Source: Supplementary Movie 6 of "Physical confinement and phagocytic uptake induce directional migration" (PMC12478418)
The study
The authors film murine microglia-like BV-2 cells given IgG-coated beads, either in open media or confined under a layer of 1% agarose, and test how confinement, the cytoskeleton and adhesion to the substrate bear on bead uptake and cell migration.

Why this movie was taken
It compares two coatings of the glass. Top row: 10 µg/mL fibronectin (FN), the standard coating. Bottom row: 100 µg/mL PEG-poly-L-lysine (PEG-PLL), used to limit integrin-mediated adhesion. Left column: cells in media; right column: cells confined under agarose. Grey is relief contrast, showing cells and the 2 µm beads. Red is pHrodo on the mouse IgG coating the beads; it fluoresces in acidic surroundings such as the phagolysosome, so it reports internalized beads. Beads spread less evenly under agarose, so bead density can differ between fields. 20x air objective, one image every 10 min for 8 h; no clock is printed. Scale bar 50 µm.

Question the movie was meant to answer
Do bead uptake, and the way cells move before and after it, depend on the surface coating, in media and under confinement?

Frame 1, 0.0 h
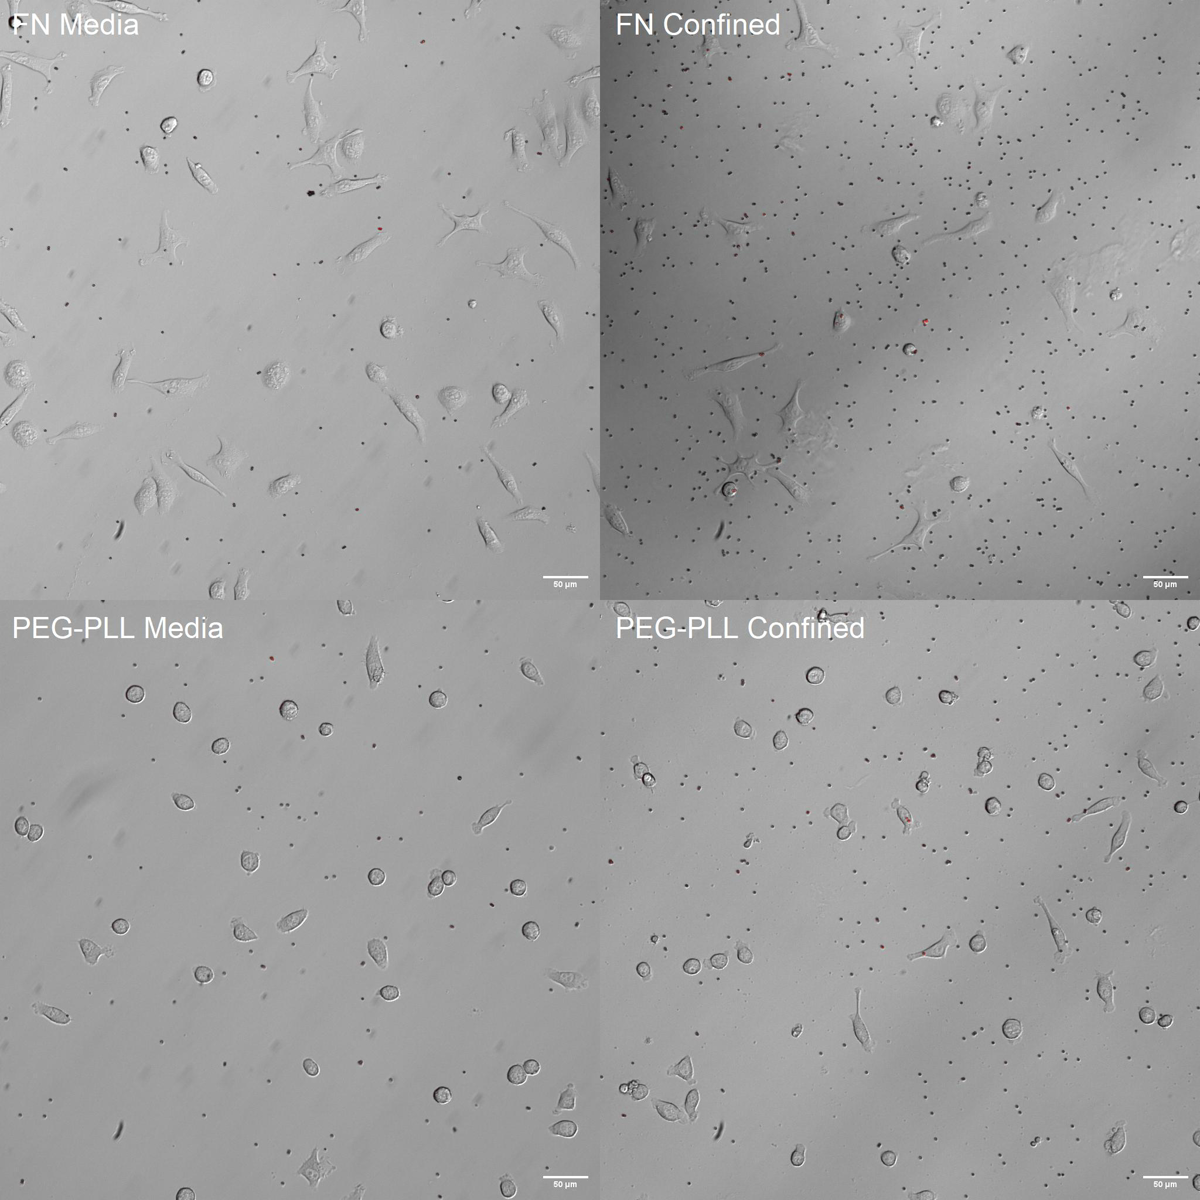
BV-2 cells are professional phagocytes: in macrophages and microglia, Fcγ receptors bind IgG on a particle, signal through Syk, and drive actin to push membrane around it. The sealed phagosome then acidifies through V-ATPase proton pumping and lysosome fusion, which is what pHrodo reports, so signal should lag engulfment. Integrins gripping fibronectin normally support spreading and traction. PEG-PLL should weaken that grip, while agarose presses cells against the glass and may let them move with less adhesion. The experiment asks whether finding, eating and carrying beads needs the integrin grip, with or without confinement.

At the start, the coating already sets cell shape. On fibronectin most cells are spread thin, spindle-shaped or multipolar, and a few under agarose are very broad and flat. On PEG-PLL most are compact and round, as expected for weak adhesion, yet some are elongated or extend processes in both media and confinement, so attachment is reduced rather than abolished. Uptake has barely registered: nearly all beads lie free and pHrodo-dark. A few confined cells carry signal, probably from beads taken up before imaging began, but isolated beads outside cells also glow weakly, so a red spot alone does not prove internalization. Beads are far denser in the confined fibronectin field, giving those cells more encounters.

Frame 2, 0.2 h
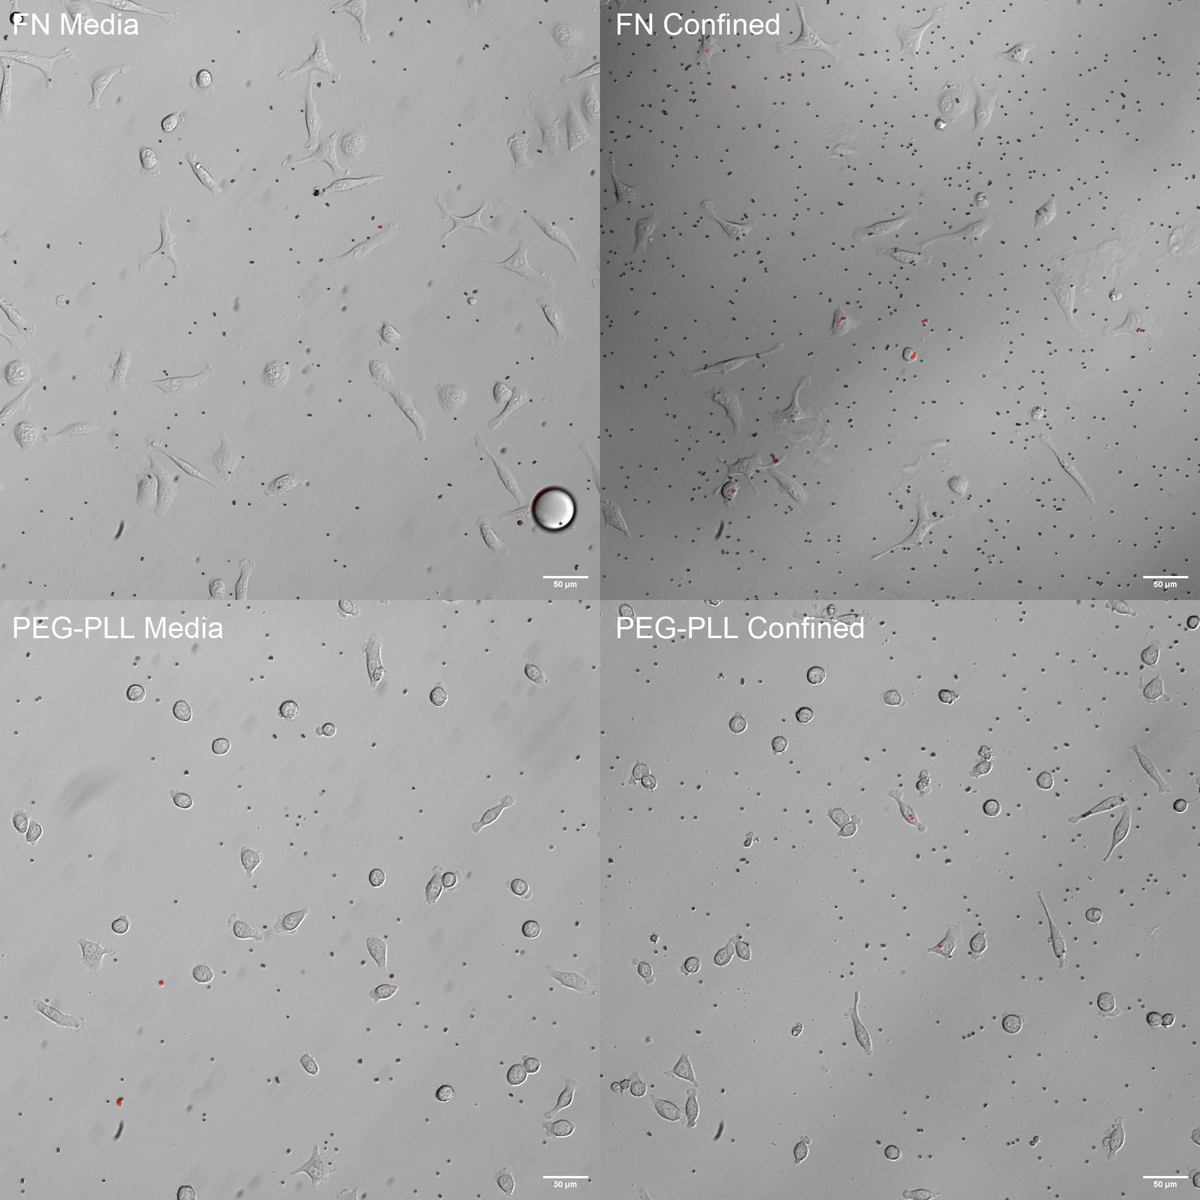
Uptake is already under way in the confined fibronectin field. Within 10 minutes more cells there carry pHrodo signal, including a compact cell with a bright spot at its edge and a previously round cell that has flattened into a spindle with signal inside. Macrophages can engulf and begin acidifying an IgG particle within minutes, so this timing is plausible, but the dense beads there could explain the lead without any effect of coating. The other three fields show little cell-associated signal, and the brightest spots in PEG-PLL media lie away from cells, so they are not evidence of uptake.

On PEG-PLL in media, several rounded cells now push out small, thin lips, and others lengthen or broaden. They can still protrude, presumably by actin polymerization, despite weak grip, yet most hardly change position. Shape is also unstable under agarose on PEG-PLL, where one elongated cell has rounded up. More beads have settled in both media fields, so encounters there should rise.

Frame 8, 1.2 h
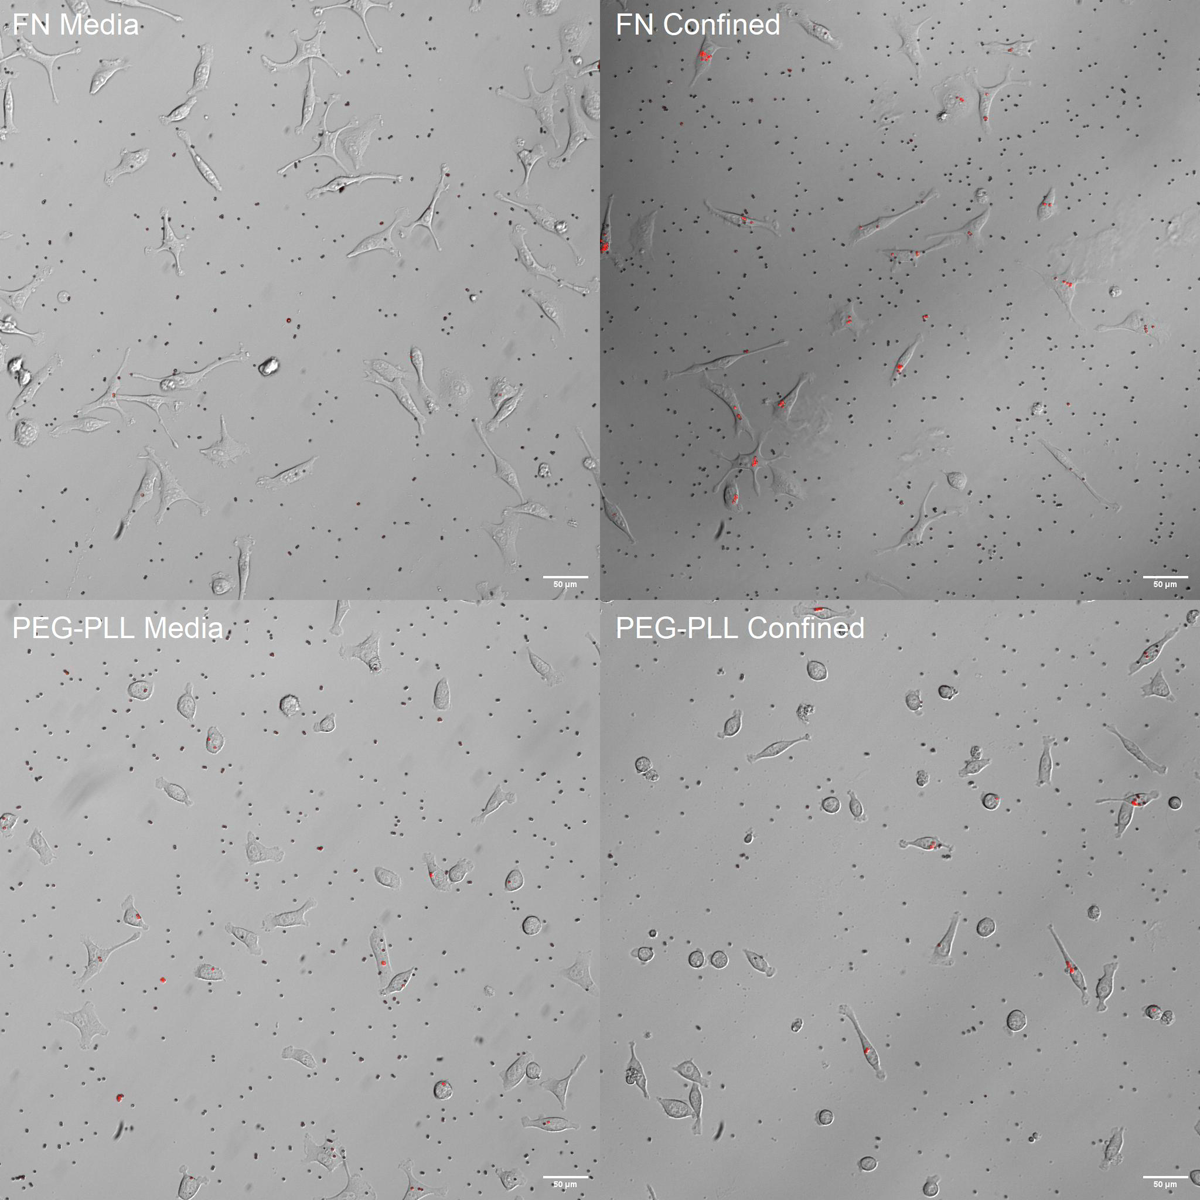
Phagosomes are now acidifying under all four conditions, so weak integrin grip does not block uptake. In confined fibronectin, many cells build up pHrodo signal gradually over the hour, and several hold clusters near the cell body. This fits repeated engulfment, with phagosomes probably carried inward along microtubules as they mature. The compact cell that ate early stretches into a spindle while keeping its load, so eating does not lock its shape.

On PEG-PLL, signal appears in confined elongated cells, two of which shift 20-40 µm with it, and in both round and spread cells in media. Full spreading is therefore not required; beads within reach may be enough. Many PEG-PLL cells in media have also lengthened or spread, so their adhesion is growing, perhaps through secreted matrix or adsorbed serum proteins. Fibronectin cells in media extend long processes but show little signal despite more settled beads. Two of them instead round up and turn refractile by about 0.7 h; at 1.2 h one is pinched into two lobes and the other is changing shape, so both are probably dividing. Uneven bead supply still prevents ranking the coatings.

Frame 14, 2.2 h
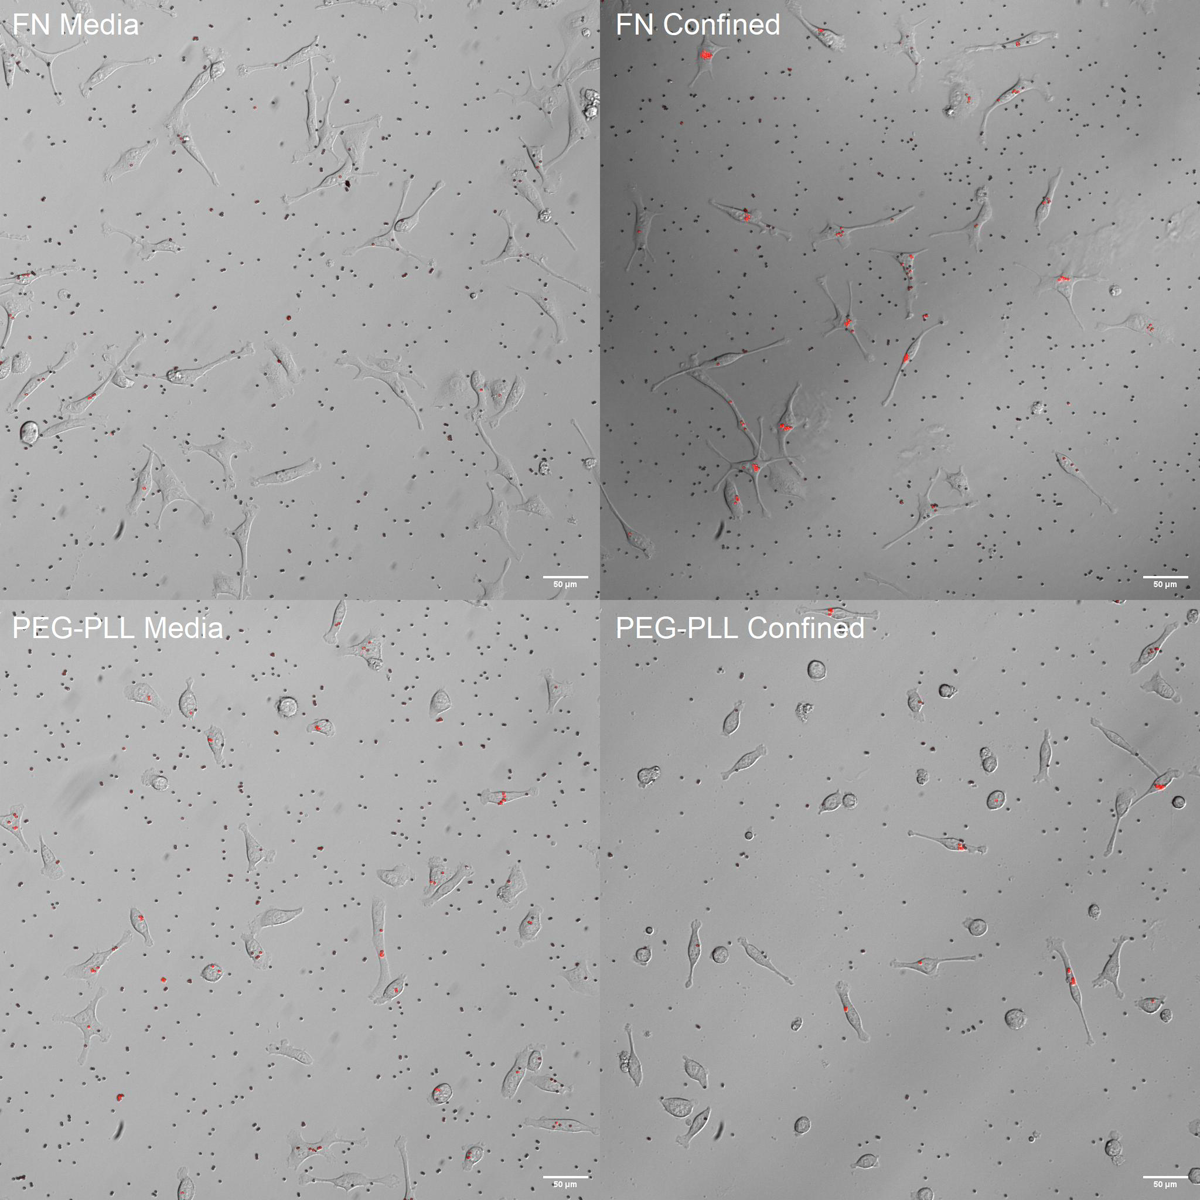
PEG-PLL cells in media now show more uptake than fibronectin cells in media, although similar numbers of beads have settled around them: their total pHrodo-positive area is about four times larger. Weak grip is clearly no handicap, and less spread cells may have membrane and actin to spare, but one field per coating cannot prove that. On PEG-PLL, one elongated cell brightens from a trace at its end to a strong cluster over about 40 minutes, and a small round cell spreads as its signal appears. This stepwise rise fits successive engulfment plus progressive acidification, which pHrodo alone cannot separate. Several fibronectin cells have started, gaining small spots as they reshape their processes. Both rounded fibronectin cells have also divided: by 1.3 h one has become two bodies that flatten side by side by 1.8 h.

Under agarose on fibronectin, loaded cells extend long, branched processes while most of the signal stays near the cell body, so cargo does not prevent remodelling. On confined PEG-PLL, a round cell stretches into a spindle and a loaded spindle shifts about 50 µm along its axis. Confinement may provide enough friction for this despite weak integrin grip. Many round cells there remain pHrodo-dark, perhaps because they meet few beads or protrude little.

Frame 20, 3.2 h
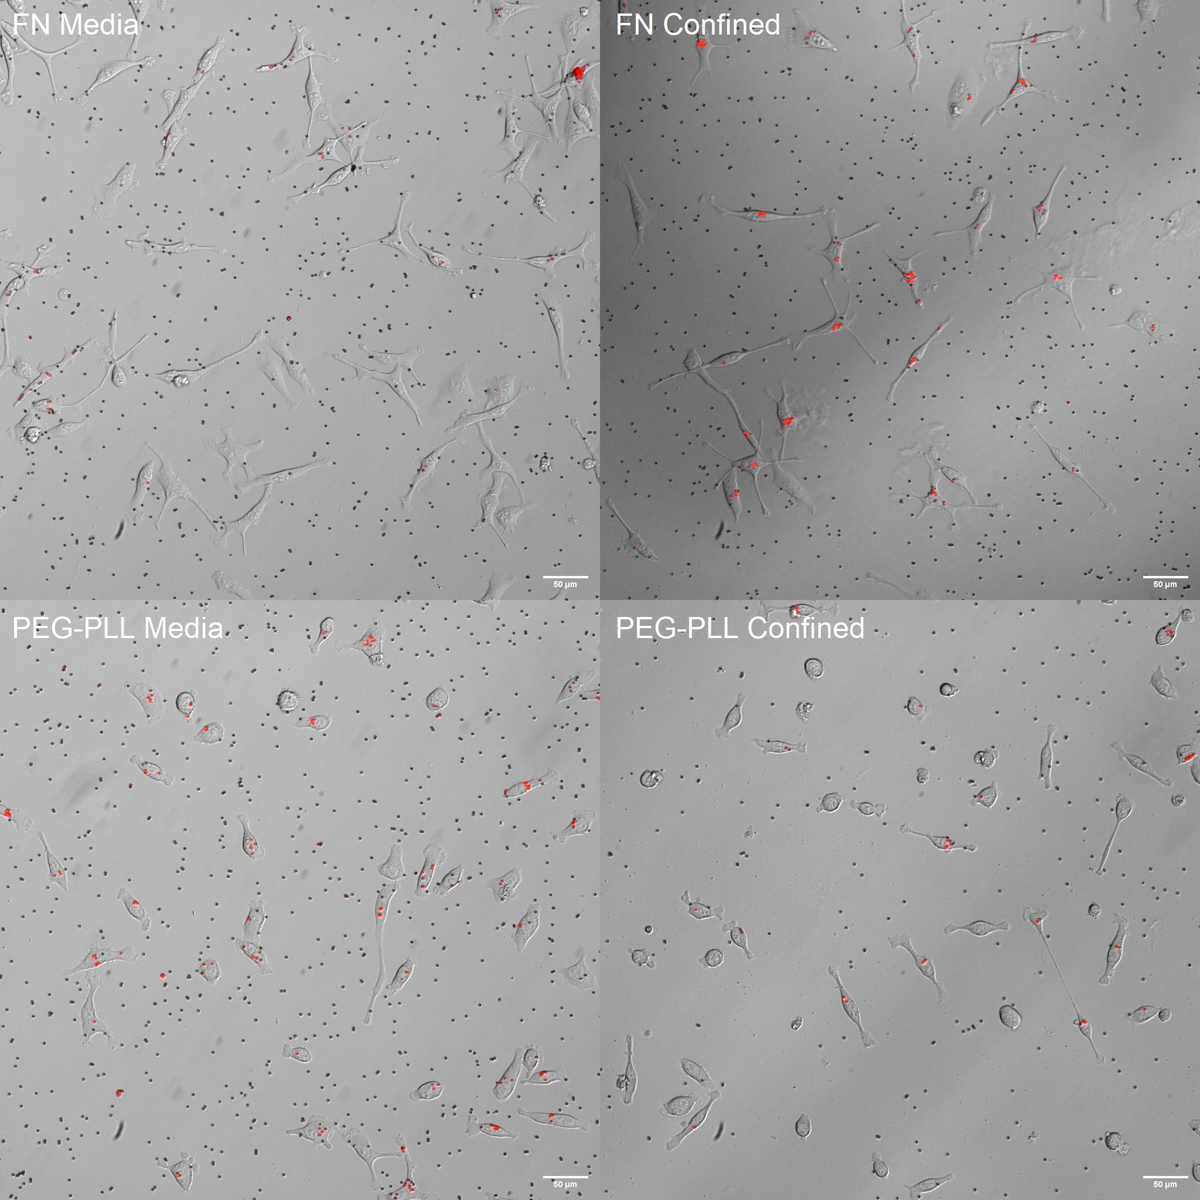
Fibronectin cells in media keep dividing as well as eating. One large round cell, carrying only faint pHrodo signal, blebs at 2.7 h and has become two adjacent round cells by 2.8-3.0 h; one of them is already flattening at 3.2 h, which fits mitosis. Rounding therefore does not always mean weak grip, and a few PEG-PLL round cells could be mitotic too. Nearby, a spindle extends out of a cell group with pHrodo spots along its body, so carrying beads is compatible with movement. The brightest signal, a dense clump appearing at the field edge, may be a bead aggregate and is weak evidence of uptake.

On confined PEG-PLL, one loaded cell is pulling itself in two. Its ends advance in opposite directions, each with its own phagosome cluster, and the clusters go from about 13 to 125 µm apart while the cell between them thins to a thread. No rounding or blebbing precedes this, so it does not look like mitosis. Two competing fronts, neither gripping well enough or being retracted in time, could do it: dendritic cells whose retraction is impaired rupture into moving pieces this way [PMC7265309]. More PEG-PLL cells gain signal, especially in media. In one confined fibronectin cell, scattered spots gather into a cluster, supporting inward phagosome transport.

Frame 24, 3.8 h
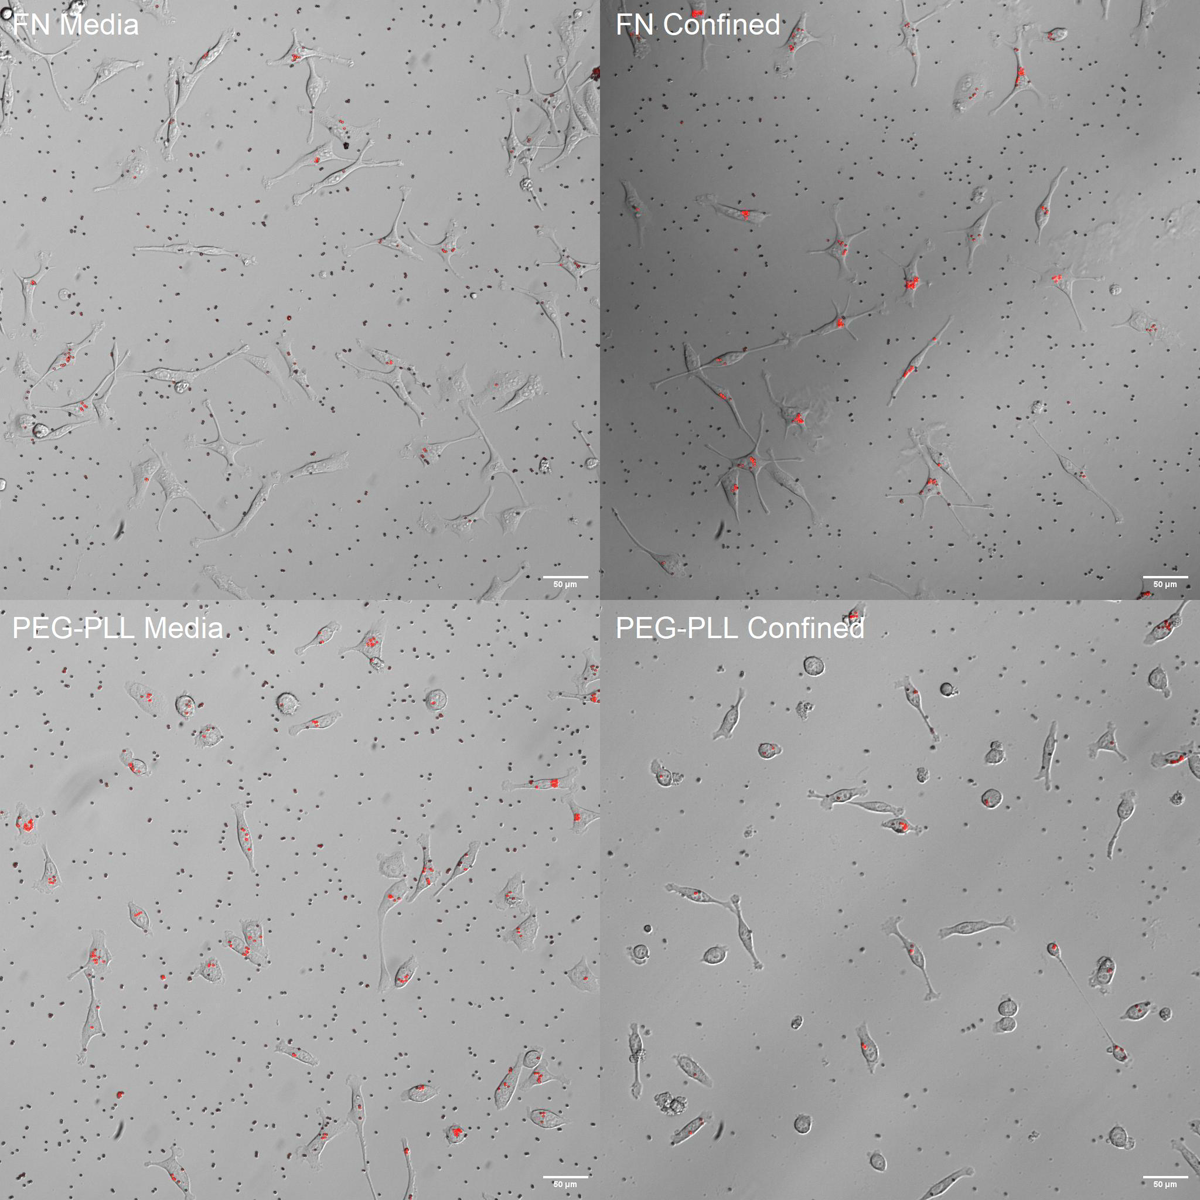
Confined PEG-PLL cells can divide with little integrin grip. One smooth, round, pHrodo-dark cell blebs violently at 3.3 h and becomes two adjacent round cells by 3.5 h. Polar blebs commonly relieve cortical pressure during cytokinesis, so this is probably mitosis rather than death. A second cell rounds up and is two-lobed and blebbing by 3.8 h; its outcome is still open.

Confined PEG-PLL cells also move and remodel with cargo. One pHrodo-positive cell shifts about 50 µm, while a loaded round cell stretches into a spindle and two loaded spindles shorten or round up. The cell being pulled in two stretches to about 170 µm between its phagosome clusters at 3.7 h. One end then lets go, rounds up with its own signal and recoils about 45 µm toward the other by 3.8 h, fitting a taut, elastic strand still joining the two bodies.

Fibronectin cells in media keep gaining pHrodo spots, while most confined fibronectin cells mainly remodel their processes and retain signal.

